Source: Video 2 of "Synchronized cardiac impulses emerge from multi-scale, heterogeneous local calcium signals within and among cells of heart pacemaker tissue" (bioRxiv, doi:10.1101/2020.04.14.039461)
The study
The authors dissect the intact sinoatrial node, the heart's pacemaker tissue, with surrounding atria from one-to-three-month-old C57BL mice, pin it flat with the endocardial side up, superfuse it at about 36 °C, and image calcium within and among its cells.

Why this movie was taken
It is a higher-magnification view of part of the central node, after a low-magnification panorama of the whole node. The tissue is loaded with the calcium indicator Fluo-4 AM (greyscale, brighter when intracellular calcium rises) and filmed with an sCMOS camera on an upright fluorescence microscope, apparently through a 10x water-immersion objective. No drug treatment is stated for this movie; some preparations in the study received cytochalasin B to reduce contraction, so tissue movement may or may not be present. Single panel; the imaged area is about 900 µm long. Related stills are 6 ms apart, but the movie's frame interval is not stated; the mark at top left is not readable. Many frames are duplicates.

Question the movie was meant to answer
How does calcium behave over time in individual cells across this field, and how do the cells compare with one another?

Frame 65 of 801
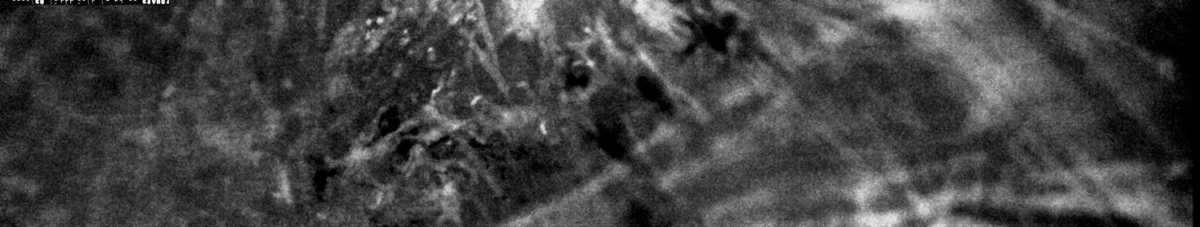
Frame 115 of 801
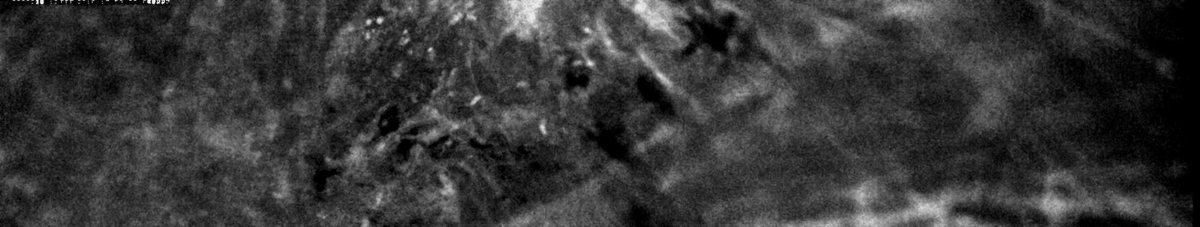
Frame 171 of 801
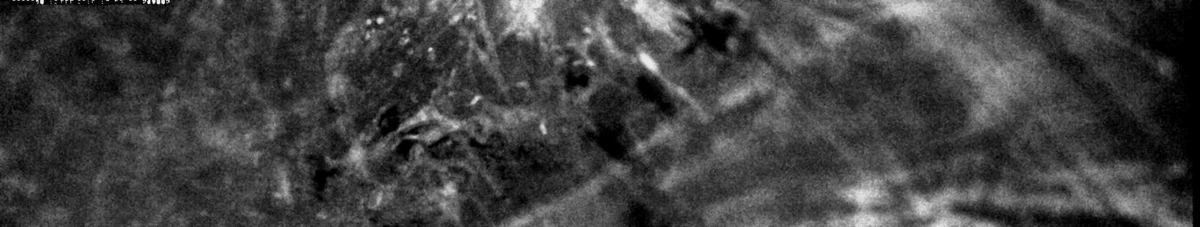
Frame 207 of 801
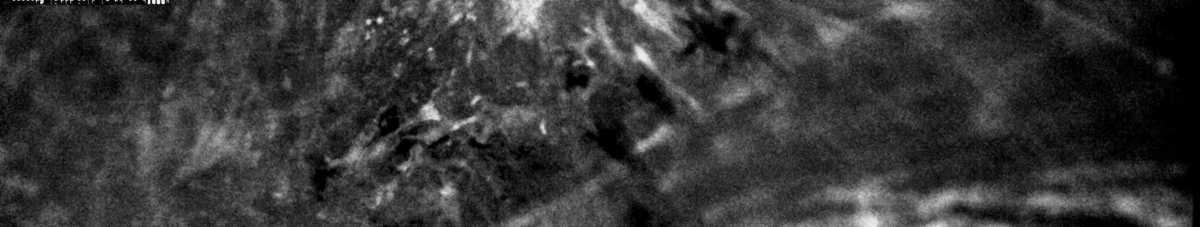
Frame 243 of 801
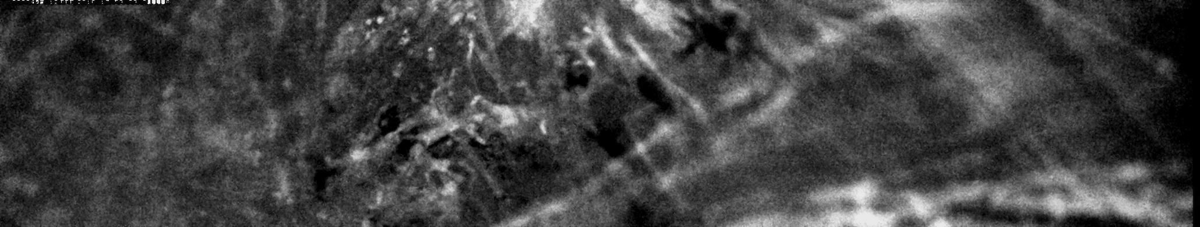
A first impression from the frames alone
A cell pair runs on its own cycle of about 94 frames and slides through the shared 53-frame beat. Seen: eight firings near frames 63, 150, 243, 335, 433, 533, 626 and 719. They occur after, with, before and again after the shared upstroke. Intervals run about 88 to 100 frames and seem longest when the pair fires near coincidence with the shared beat. Inference: this looks like a weakly coupled oscillator whose interval is slightly altered by its phase relative to the node, rather than a captured or blocked follower. Such phase modulation would be a measurable trace of coupling.

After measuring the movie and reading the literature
Slow pacemaker-node cell group drifts through the heartbeat
In one film of a mouse heart pacemaker, a small group of slender cells flashes with calcium about once every 1.77 heartbeats, drifting through the beat; the authors had already plotted this slow rhythm, and whether the heartbeat nudges its timing is not shown.

The pacemaker node is expected to pull its cells to one rhythm. In this field most tissue fires together every 53 file frames. The slender pair does not. All eight firings the first reader listed are there, within about two frames, at intervals of 89 to 99 frames. On average each falls about a quarter of a beat earlier relative to the shared upstroke than the last, so the pair meets the beat, drifts through it and meets it again. Image drift and background light do not explain it. This is one group in one preparation.

Two details change the picture. The pair belongs to an arch ending in a second thick cell about 100 pixels away, which fires in all eight of the same cycles but alternates in size. One thin branch beside the pair had extra activity, so not every neighbouring process follows the rhythm. And the bumps between firings are no larger than those in empty flanks, so they are probably out-of-focus light.

The group does not look like a blocked follower: firings sweep the whole beat, and the second sweep does not repeat the first. A slow rhythm of its own is the best reading. Whether it arises in these cells or comes from outside the frame was not tested.

Is it nudged by the node? The movie does not show this. Two firings at almost the same phase were followed by 89 and 98 frames, and a shuffle test on seven intervals finds nothing (p 0.3-0.4), though seven intervals have little power. The paper offers a longer record: ROI 12 of Fig 4C sits on this pair, and its intervals match the movie's (r about 0.95). Over 14 intervals read by eye, phase explains 40-45% of interval variance, with p from 0.04 to 0.09 by digitisation; the first half alone gives p 0.47 and the last p 0.11. That is a hint at most, and several variants were tried.

The slow rhythm is therefore already in print: the authors plotted it, quote 4.7 Hz for ROI 11, whose trace resembles the partner cell, and argue that nodal cells differ in frequency. A later review says some cells are not synchronised with the atrium. What I did not find in the passages read is the phase slip or any phase-response analysis. Of five other movies, only Video 6 holds an off-beat cell, irregular and too brief to test.

Overall: the drift is sound, an uncaptured slow rhythm is well supported for this one group, and coupling remains unproven at about one in three. A phase-response curve from the full raw record, with pacing, would decide it.

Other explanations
1. Uncoupled slow oscillator with ordinary jitter (CV 4%): fits the movie, where the shuffle test does not reject it; borderline in the longer trace. Against: p 0.04 in one digitisation. 0.42.
2. Phase-modulated oscillator (the reader's): borderline in the longer trace; absent from the movie test; same starting phase gave 89 and 98 frames. 0.33.
3. Follower of another slow source off-field or out of focus: the arch runs to the top edge. Against, weakly: the lower pair tip rises 0.5-1 frame before its top, at the resolution limit. 0.2.
4. Blocked follower (2:1 or Wenckebach-type) of the shared beat: expects a restricted latency after a conducted beat, with skips. The 8 phases instead cover the cycle. 0.05.
5. Artefact: no drift or splice seen; background near the pair carries only the shared beat. Below 0.01.
6. Visible subthreshold response of the pair to each shared beat: not supported. Bumps are about 1-3 grey levels against 3-4 in empty flanks; one of 5 sampled windows in each trace fell on a decaying transient and is uninformative.

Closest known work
Nearest: the source preprint itself (opened): same cells, slow rhythm plotted; no phase analysis found. Nearest other paper opened: PMC10150214 (review): transients in some nodal cells are not synchronised to the atrial rate and rhythm, citing this work. Also opened: PMC7641277, mutual and tonic entrainment of firing and nonfiring cells, no drifting non-integer group in the passages read; PMC8259512, isolated mouse nodal cells with tonic or irregular firing, superior mean 4.04 Hz, but isolated. PMC9665107 (published version of the source): tried, not available. PMC10750401 and PMC9091312: abstract openings only, models with modules or cells of different rates. Phase-resetting papers (Jalife 1984; Anumonwo et al.) seen only in the source's reference list. Left as new: the measured slip through the beat (8 firings, 1 group) and same-cycle firing of a partner cell; phase modulation only as an open question.

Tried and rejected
Fixed 2:1 capture and strict 7:4 lock (phases do not repeat). Dependence on the bundle's two-beat alternation: R2 0.69 in the movie (n=7, significance untested), but R2 0.10, p 0.55 in the longer trace. Two-harmonic phase curve: R2 0.62, shuffle p 0.06, AR(1) p 0.045. Simulated modulation of 3-6 px with 1 px noise was detected in 91-100% of runs at n=14; that noise was optimistic, and no power test was run for n=7, so the movie's null result is weak. Subthreshold bumps rejected as haze. The dominant-period map of the main movie failed from lack of memory. Figure timings were read by eye twice, about 2% error.

